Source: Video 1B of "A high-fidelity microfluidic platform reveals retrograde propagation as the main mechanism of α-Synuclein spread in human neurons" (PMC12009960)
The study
The authors build two-chamber microfluidic devices, joined by patterned microchannels 1 mm long and meant to let axons cross in one direction only (forward to reverse chamber). They use them to study how α-synuclein pathology moves between groups of neurons.

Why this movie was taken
It is part of the tests of the "fine leaves" microchannel pattern, which uses the tendency of neurites to follow edges. Primary mouse hippocampal neurons grow in both chambers, infected with lentivirus for α-synuclein tagged with EGFP in one chamber and mCherry in the other. This field shows the reverse-chamber culture (apparently on the left) and its side of the microchannels, with leaf-shaped features (right). Green is EGFP-tagged α-synuclein and marks cell bodies and neurites; no mCherry is visible. Confocal, 20x water objective, two planes 2 µm apart. Stated timing: every 15 min for 24 h, although the file has about 130 frames, so the exact time per frame is unsure. No clock or scale bar.

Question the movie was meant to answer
How do axons from the reverse chamber behave in the patterned microchannels over time?

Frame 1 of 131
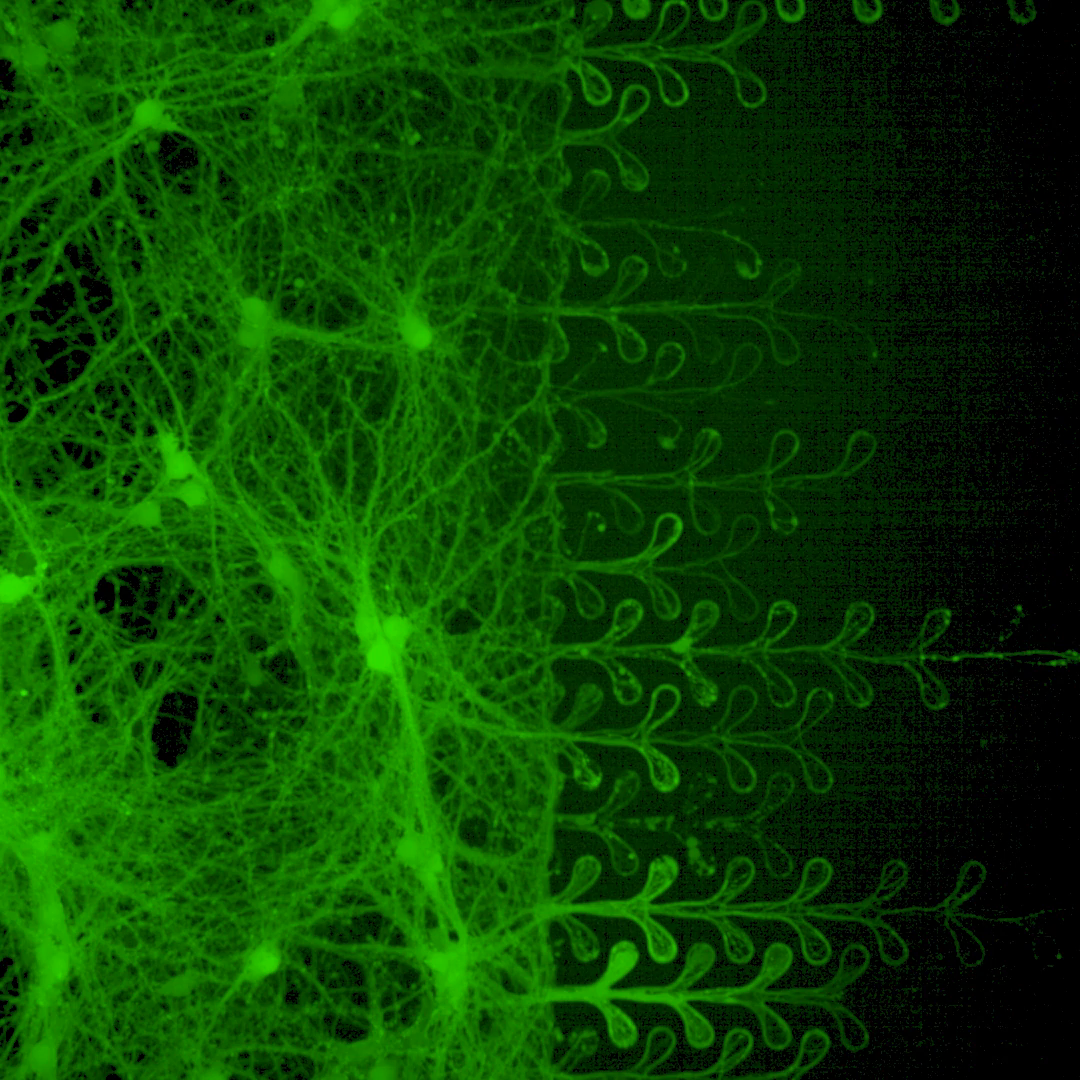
Hippocampal neurons of the reverse chamber have already built a dense network and sent axons into the microchannels against the intended direction of travel. α-Synuclein is a small, mostly soluble presynaptic protein, so the overexpressed EGFP fusion fills somata, singly or in small clusters, and the mesh of neurites between them. Uninfected cells would be invisible, so the dark gaps need not be empty.

An axon advances by its growth cone, where actin probes the surface and microtubules consolidate the chosen path. Because growth cones adhere to edges and the shaft behind them resists sharp bending, axons tend to follow walls. The leaves exploit this: axons diverted from the central stem outline each leaf as a loop, which probably steers them back toward their own chamber or holds them there.

Trapping is strong but incomplete at this point. Most channels hold axons only as far as the first few leaves, and some leaves are packed with signal, suggesting repeated entry or bundling. One axon or thin bundle has run well beyond its neighbours along its stem. Another channel contains broken, beaded signal, possibly degenerating axons. The movie can now test whether growth cones keep advancing, turn back, stall or retract.

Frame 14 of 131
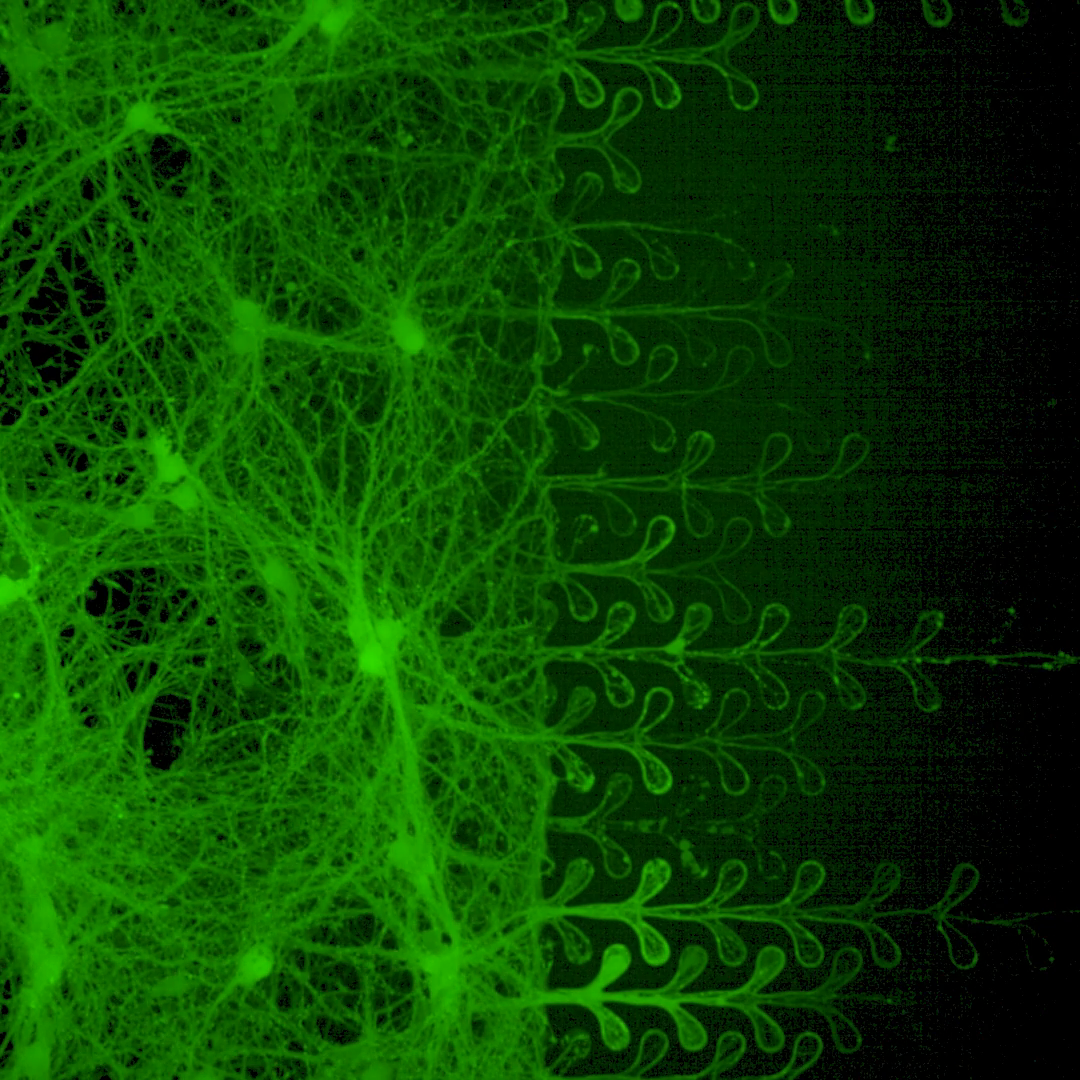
Growth cones are following the leaf walls and being sent back toward their own chamber, while the crowded channels hold their fronts. In the third channel from the top, the bright ending that sat at the tip of a lower leaf crept along the wall nearer the chamber, regained the stem by frame 4 and then ran about two leaf spacings back toward the chamber by frame 10. This is the U-turn the leaves are meant to impose. The shaft behind it faded, so the body is probably a growth cone on a very thin axon; a growth-cone-like actin wave passing along an existing axon could look similar, although such waves mainly run from soma to tip in young hippocampal neurites (PMC5741660).

In the fifth channel, another bright tip advanced along the stem, circled a distant lower leaf and was back at the stem by about frame 13, and a swollen end in a nearer leaf became a thin loop. In the lowest strongly filled channel, a process emerged at about frame 8 and now reaches a little over half a leaf spacing past the last filled pair, so escape continues. The second-lowest channel's long front stays thin and beaded.

In the chamber, somata stay anchored as fine neurites rearrange around the gaps. The broken channel remains fragmented.

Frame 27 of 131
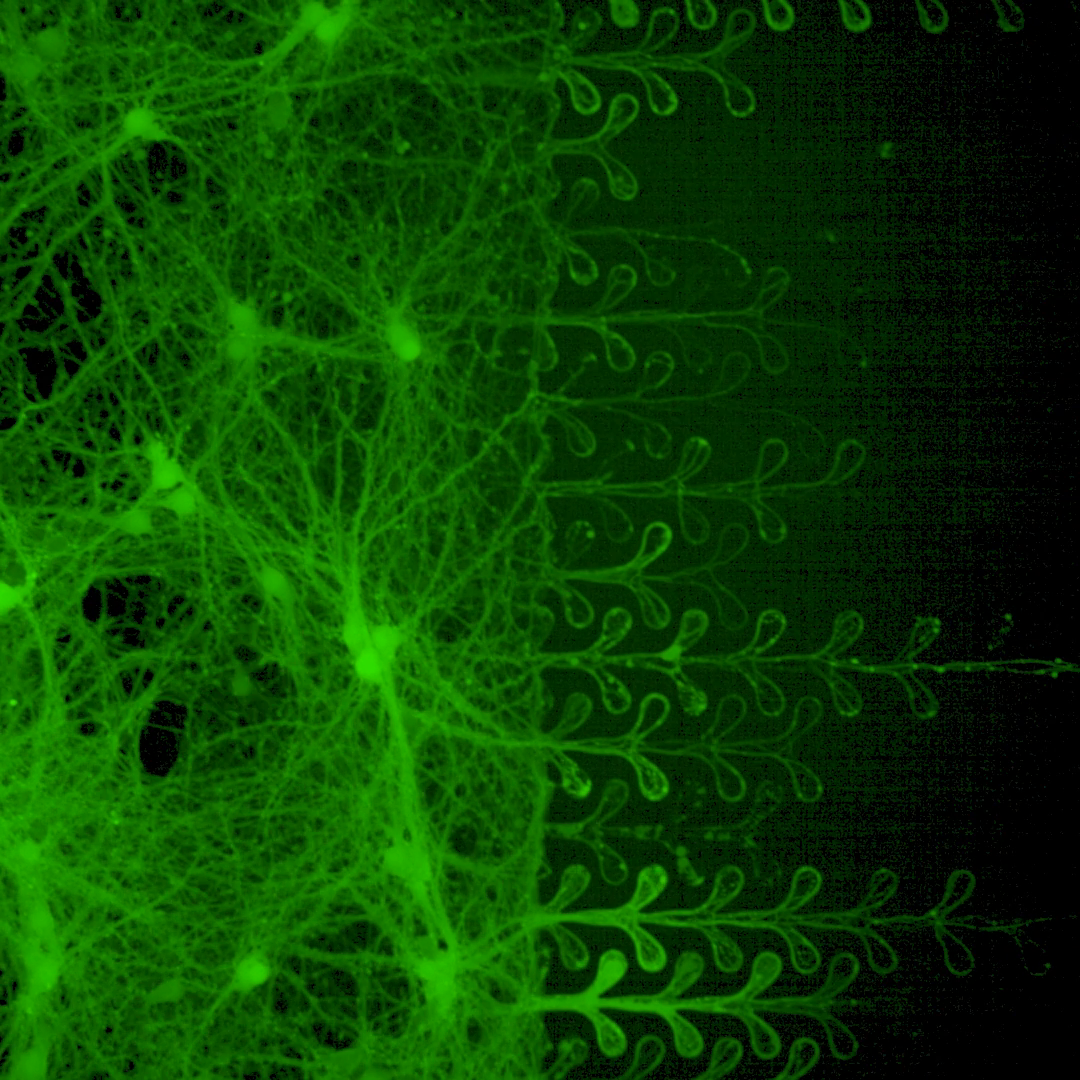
The crowded channels hold their fronts, but individual axons are advancing, withdrawing and turning back. In the lowest strongly filled channel, the process that had slipped past the last filled pair withdrew, grew part of the way back by about frame 22 and is shrinking again now, so that escape was tentative. Growth cones commonly alternate between advance and retraction in this way.

Behind the front, a growth cone in the sixth channel from the top left the stem and climbed the first upper leaf, where its bright tip has paused near the leaf's end. Leaves that the first axons passed by can therefore still catch later axons or branches. In the two longest-reaching channels, bright swellings crept along the stem toward the chamber. In the second-lowest strongly filled channel a second fine strand appears where they passed, consistent with an axon growing homeward beside the outgoing one.

In the broken channel, the outer lower loop, nearly whole earlier, has begun to fragment, while the loops next to the chamber stay intact. This resembles degeneration beyond a break, where axons are cut off from their somata.

In the chamber, somata stay anchored. Fine strands at the rim of the lower oval gap cleared early in the interval, probably because neurites under tension zipped together or withdrew.

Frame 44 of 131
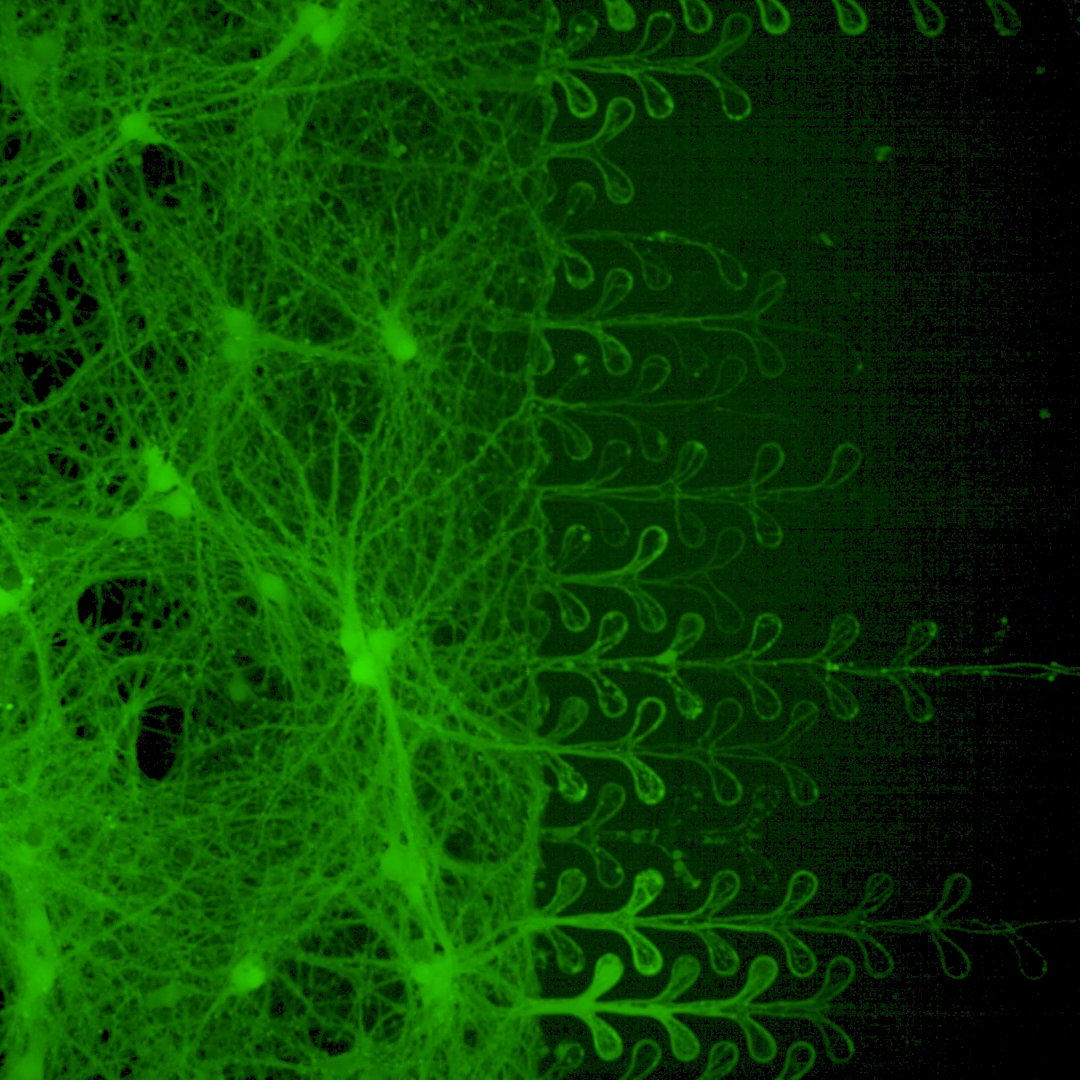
Leaves are now visibly turning axons around and sending them home. In the third channel from the top, a bright growth cone came down the outer wall of a lower leaf, rounded its tip and climbed the wall nearer the chamber. It regained the stem by about frame 41 and is now about two-thirds of a leaf spacing along its way back to the chamber. This time its shaft remains, so the axon lines both walls. In the fifth channel, a fainter bright tip left a distant lower leaf and has moved back along the stem by a similar distance. Edge adhesion and axon stiffness explain both turns: the cone keeps to the wall until the wall itself points back.

In the sixth channel, the cone in the first upper leaf has rounded the leaf's end, and a second process is climbing the opposite wall. In the second-lowest strongly filled channel, the beaded arc around the most distant leaf has become a nearly complete loop and the outer stem now carries two strands, while a fine process still continues beyond the leaf.

The process that had slipped past the last filled pair in the lowest strongly filled channel has withdrawn. Somata stay anchored while strands around the chamber gaps shift slightly, and the broken channel shows no regrowth.

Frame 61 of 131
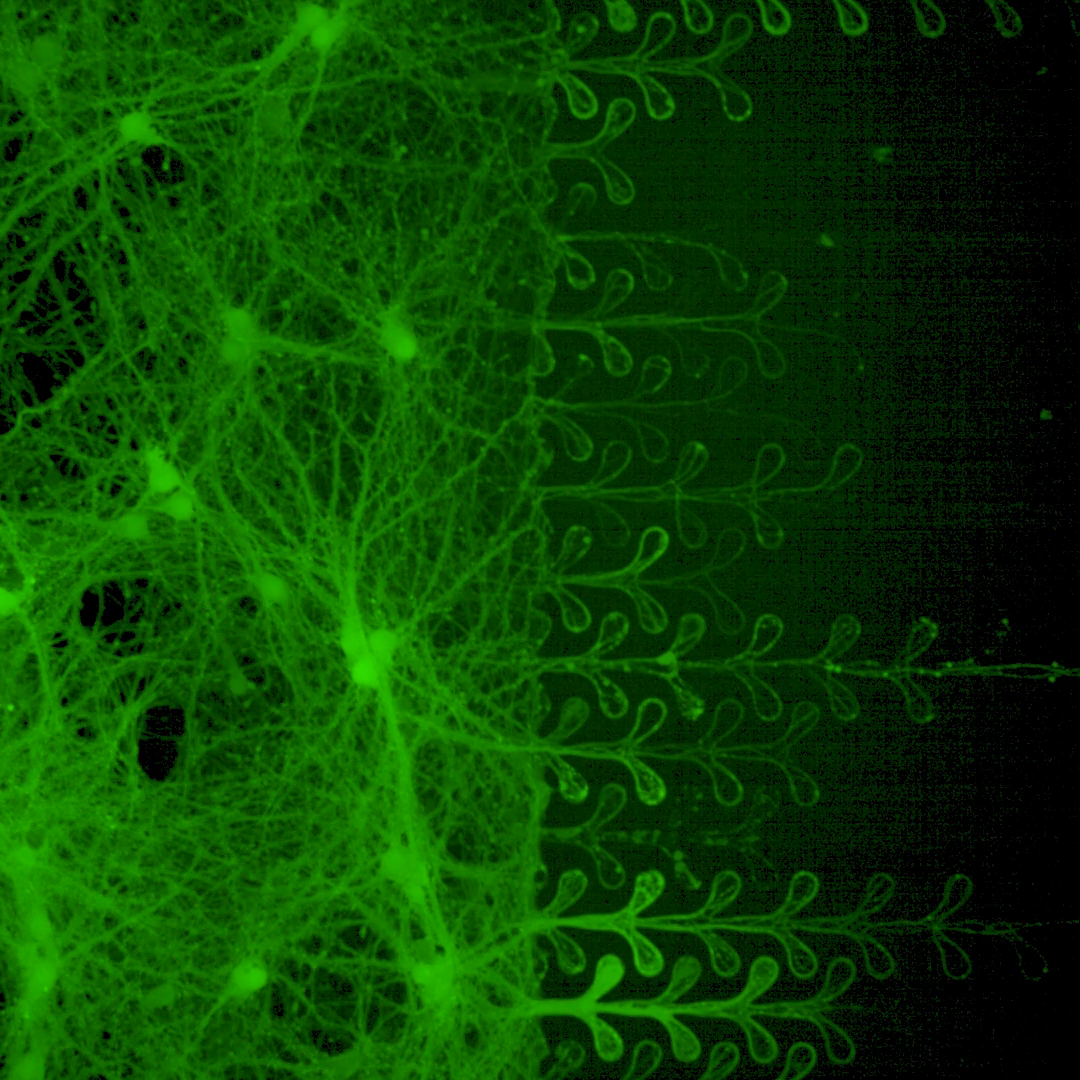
Turned axons are completing their return while most crowded channels hold their position for another 3–4 h or so. In the third channel from the top, the bright growth cone reached the channel entrance by about frame 51, leaving a shaft that still lines both walls of its leaf. In the fifth, the fainter returning tip moved about one more leaf spacing toward the chamber before merging with its neighbours. The leaves therefore do more than hold axons: edge-following can carry a growth cone all the way back.

Behind the front, the second process in the first upper leaf of the sixth channel met the first, and the leaf became fully outlined by about frame 58. This leaf had been empty when the movie began, so trapping continues after the pioneers have passed.

In the second-lowest strongly filled channel, the loop around the most distant leaf looks thinner and more beaded but is still closed; uneven α-synuclein cargo, thinning or slight defocus could explain that. The fourth channel's faint process keeps the curve toward a distant lower leaf that it had at the start. In the lowest strongly filled channel, a short process is again visible beyond the last filled pair.

In the chamber, somata stay anchored as strands around the gaps rearrange. The broken channel shows no regrowth.

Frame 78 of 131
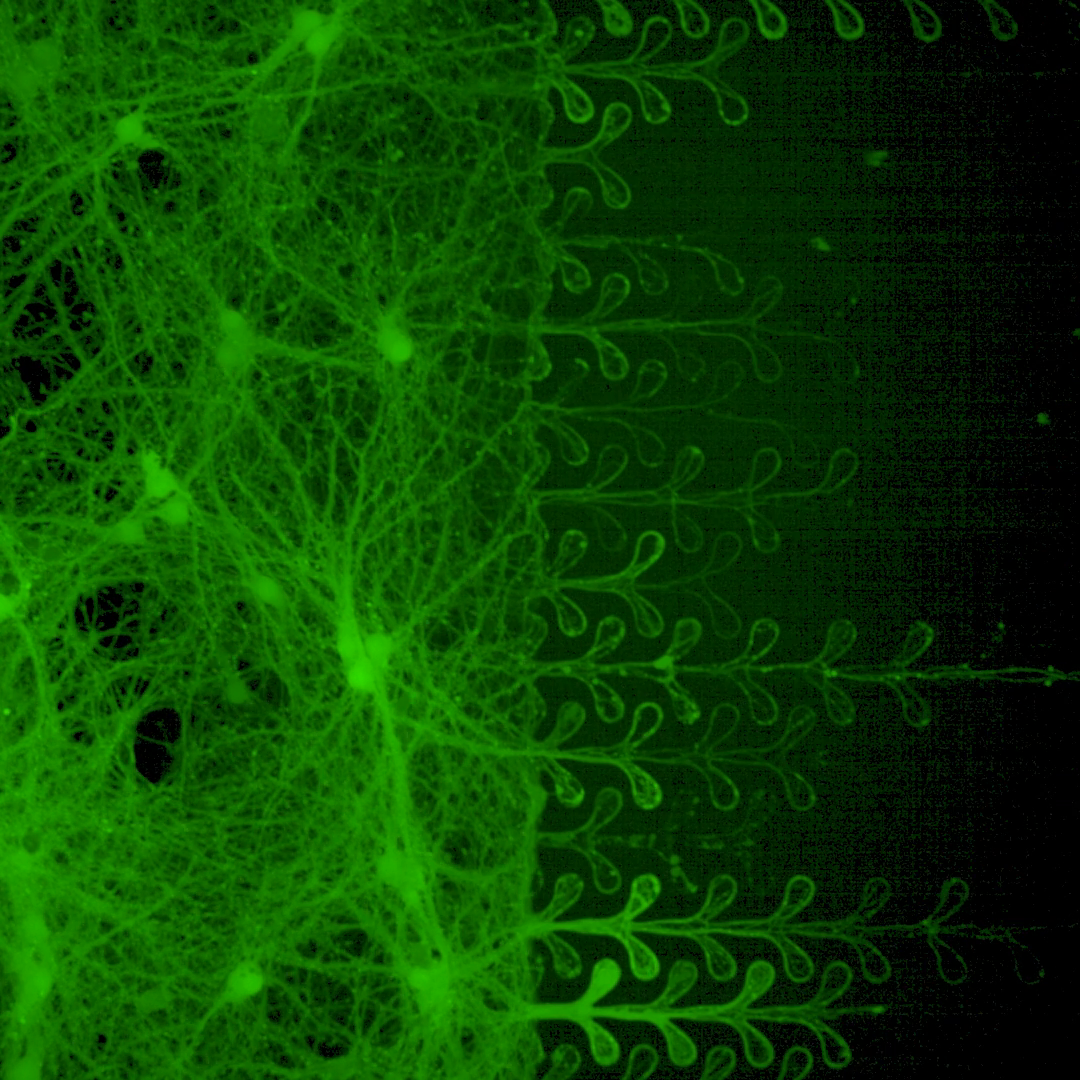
A growth cone is now pushing past the traps from a channel that looked full and static. In the lowest strongly filled channel, a process has advanced steadily since about frame 71 and ends in a bright tip more than half a leaf spacing beyond its position then. α-Synuclein-EGFP probably pools there in a thick growth cone, and the stem edge is guiding it forward instead of into a leaf. An earlier process on this route had withdrawn, so this may be the same axon trying again or a follower; it is much brighter this time.

In the fifth channel from the top, the axon around the distant lower leaf has become brighter and more continuous along the wall nearer the chamber, while the curved process in the fourth keeps its place. The sparse distant loop in the second-lowest channel stays beaded but closed. In the longest channel, a bright swelling is again creeping along the stem toward the chamber, a sign that traffic there runs both ways.

In the chamber, the upper oval gap opened around mid-interval, leaving fine crossing strands; neurites probably withdrew or bundled at its rim, though focus may contribute. Somata stay anchored. In the broken channel, the outer upper loop has faded into fragments while the loops nearest the chamber remain whole.

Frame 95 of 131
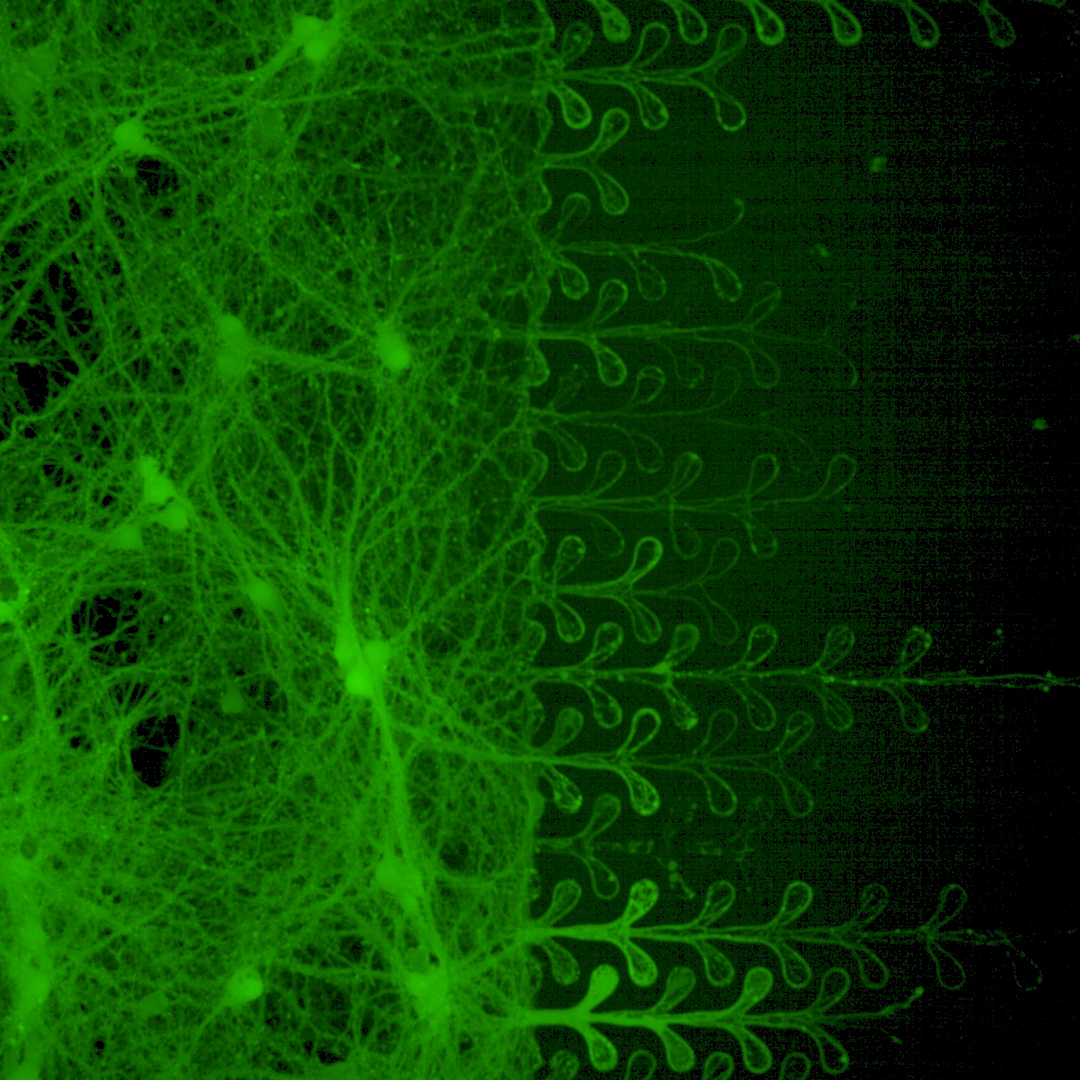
Growth cones are now being captured by leaves, including the most obvious escapee. In the lowest strongly filled channel, the bright-tipped process has advanced about half a leaf spacing, but it has curved off the stem toward the next upper leaf, and a fainter process diverges toward the opposite one. This qualifies my last note: the stem carried the axon past one leaf pair, but edge-following is now diverting it at the next.

The third channel repeats the pattern, with a new bright-ended process bending into the upper leaf opposite one already outlined. A later axon or a branch probably followed the other wall, so the two edges may sort growth cones into opposite leaves.

The sparse distant loop in the second-lowest channel is still beaded but present, which argues against rapid fragmentation. In the chamber, neurites between the two oval gaps have separated into radiating strands with new openings, probably through tension and bundling, while somata stay anchored. The broken channel shows no regrowth.

